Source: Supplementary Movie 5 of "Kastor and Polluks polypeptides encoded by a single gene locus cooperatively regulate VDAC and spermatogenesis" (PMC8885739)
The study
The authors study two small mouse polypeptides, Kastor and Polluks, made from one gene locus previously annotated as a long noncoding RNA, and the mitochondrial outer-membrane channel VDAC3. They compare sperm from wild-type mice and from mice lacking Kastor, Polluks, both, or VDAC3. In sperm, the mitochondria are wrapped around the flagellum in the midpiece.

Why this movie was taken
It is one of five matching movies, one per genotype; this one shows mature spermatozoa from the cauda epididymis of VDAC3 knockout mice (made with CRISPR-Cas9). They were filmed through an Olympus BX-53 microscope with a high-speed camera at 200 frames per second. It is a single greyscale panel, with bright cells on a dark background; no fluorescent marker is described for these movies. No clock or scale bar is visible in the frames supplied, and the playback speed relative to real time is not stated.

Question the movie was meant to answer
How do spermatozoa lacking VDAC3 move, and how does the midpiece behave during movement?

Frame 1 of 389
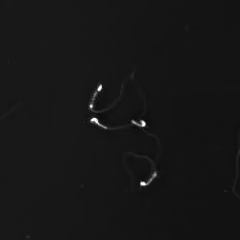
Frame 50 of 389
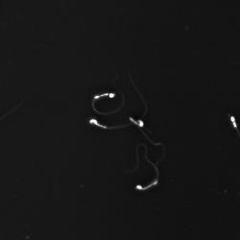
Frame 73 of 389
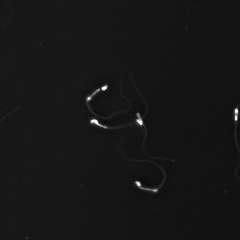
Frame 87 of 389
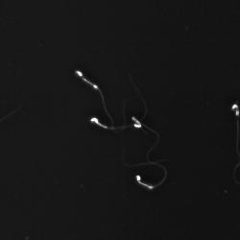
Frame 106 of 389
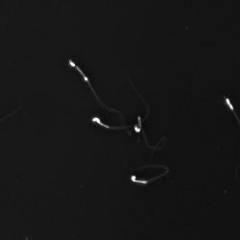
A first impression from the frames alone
The midpiece behaves as a nearly rigid lever while the tail beyond it bends strongly. Seen: in both cells the midpiece shaft stays almost straight through curled, extended and reversed tail postures (50, 87, 117, 155, 285, 365, 388), and curvature gathers at the neck and the principal-piece junction. The uppermost midpiece bows slightly in both directions, so bending is limited rather than absent. Established: bends in mouse sperm normally involve the midpiece, and earlier notes record larger curvature in the matching wild-type movie. Inference: loss of VDAC3 leaves wave generation working but stiffens the midpiece or prevents active sliding there from becoming curvature.

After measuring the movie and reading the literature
VDAC3-lacking sperm have a nearly rigid midpiece
In two mouse sperm lacking the mitochondrial channel VDAC3, the mitochondria-wrapped part of the tail bends far less than in normal sperm while the tail just beyond it bends sharply, which the source paper already reports and measures.

What could not be tested comes first: no movie here measures stiffness or three-dimensional shape, so the proposed cause stays open. The observation itself holds, in 2 of 2 measurable VDAC3-null sperm.

In these cells the midpiece stays nearly straight while the tail beyond it curls. I traced the bright shaft between head and annulus, left out the head and neck, dropped duplicate frames and removed foreshortened traces. Mutant shafts turned a median of 17 degrees and never above 40. Wild-type shafts turned a median of 34, and 42% of traces exceeded 40. Using one fixed length window for every movie, 0 of 4 mutant fragments and 21 of 21 wild-type fragments had peaks above 40 degrees. Posture does not account for this: when the bend past the annulus exceeded 40 degrees, wild-type shafts still turned more (37 against 17 degrees).

The other genotypes matter. With the fixed window, Kastor knockout bends strongly in 10 of 10 fragments, Polluks knockout in 3 of 12 and the double knockout in 0 of 16. Straight midpieces are therefore not peculiar to VDAC3 loss. Because the double knockout keeps a full-length sheath, bare sheath ends are not needed for straightness.

I had taken the small residual bow as a stiff rod yielding to the tail. A further test went against that. Bow and junction bend are almost uncorrelated within fragments, and have opposite signs in frames 86-98. The one reversal in the upper cell includes a blurred, foreshortened moment near frame 80, so the cell may have rolled. Passive stiffening remains possible, at about 50%, with loss of active bending close behind.

The source paper already reports the result. It states that midpiece wavy motility is impaired in all mutants, most in VDAC3 knockout, citing these movies, and plots about 30 degrees against about 113 in wild type. It also shows sharp bends past the midpiece, a malformed, shortened sheath and no significant change in respiration or ATP. Its supplementary text adds no bending data. Inflexible or stiff midpieces are also known from Spata33 and calcineurin knockouts and Ccdc112 knockout.

What is left is minor: the division of bending between shaft and junction, and one event in one cell in which a sharp junction bend straightened and reappeared on the other side. The finding is sound and already in print.

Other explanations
1. Loss of active bending or of its regulation in the midpiece: about 40%. For: Spata33 KO gives an inflexible midpiece with normal ultrastructure. Against: VDAC2, which links calcineurin there, remains in VDAC3 KO sperm (Fig. 5a). Untested here.
2. Hinge at the mitochondria-free ends relieves the shaft: about 25% as a contributor. For: bare ends in Fig. 7a. Against: dKO shafts are equally straight (0 of 16 above 40 deg) with normal sheath length.
3. Different posture or few reversals: about 15% as a contributor, under 5% as the whole cause. KO cells do hold one curl for long. Against: posture-matched WT shafts bend more (37 against 17 deg).
4. Tilt or projection: about 5%. Length cuts leave the difference unchanged; bending along the view axis is not excluded.
5. Tracing or resolution: under 2%. The same tracer recovers 100 deg bends in WT.

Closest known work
PMC8885739 (source, opened in passages, Figs 5-8): nearest. Same genotype, movies and claim, with a quantified angle. What is left: the split of bending between shaft and junction.
PMC8536318 (passages opened): Spata33 KO sperm have an inflexible midpiece, like Ppp3cc/Ppp3r2 KO sperm, and SPATA33 links calcineurin to VDAC2. Same motion; differs in normal ultrastructure and in VDAC2 rather than VDAC3.
PMC12218091 (passages opened): Ccdc112 KO sperm have a stiff midpiece with a defective sheath, 60% highly stiff; structure versus ATP left unresolved. Different gene.
PMC8017931 (passages opened): ARMC12 works with VDAC2/VDAC3 in sheath formation; KO gives tail bending and poor motility. Midpiece flexibility was not found in those passages.

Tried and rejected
Compliant-rod reading (bow follows tail bend): weakened by near-zero correlations within fragments, opposite signs in frames 86-98, and a possible roll. The r = 0.95 in a tilted fragment (head at 98,93; length 12.5 px) is not used because the shaft is foreshortened there.
First junction tracer ran back along the shaft in the lowest cell (near -163 to -180 deg); replaced in a check.
dKO with its own length cut (28 px, inflated by touching cells) gave 5 of 13 fragments above 40 deg; with the fixed window it gave 0 of 16. The fixed window is preferred, which revises dKO from partly straight to straight.
Rank tests on fragments (p=0.0003 against WT) are not relied on: four KO fragments come from two cells, and WT fragments also repeat cells. The same tests against Polluks KO and dKO did not reach 0.05 for peak turn (p=0.058, 0.079).

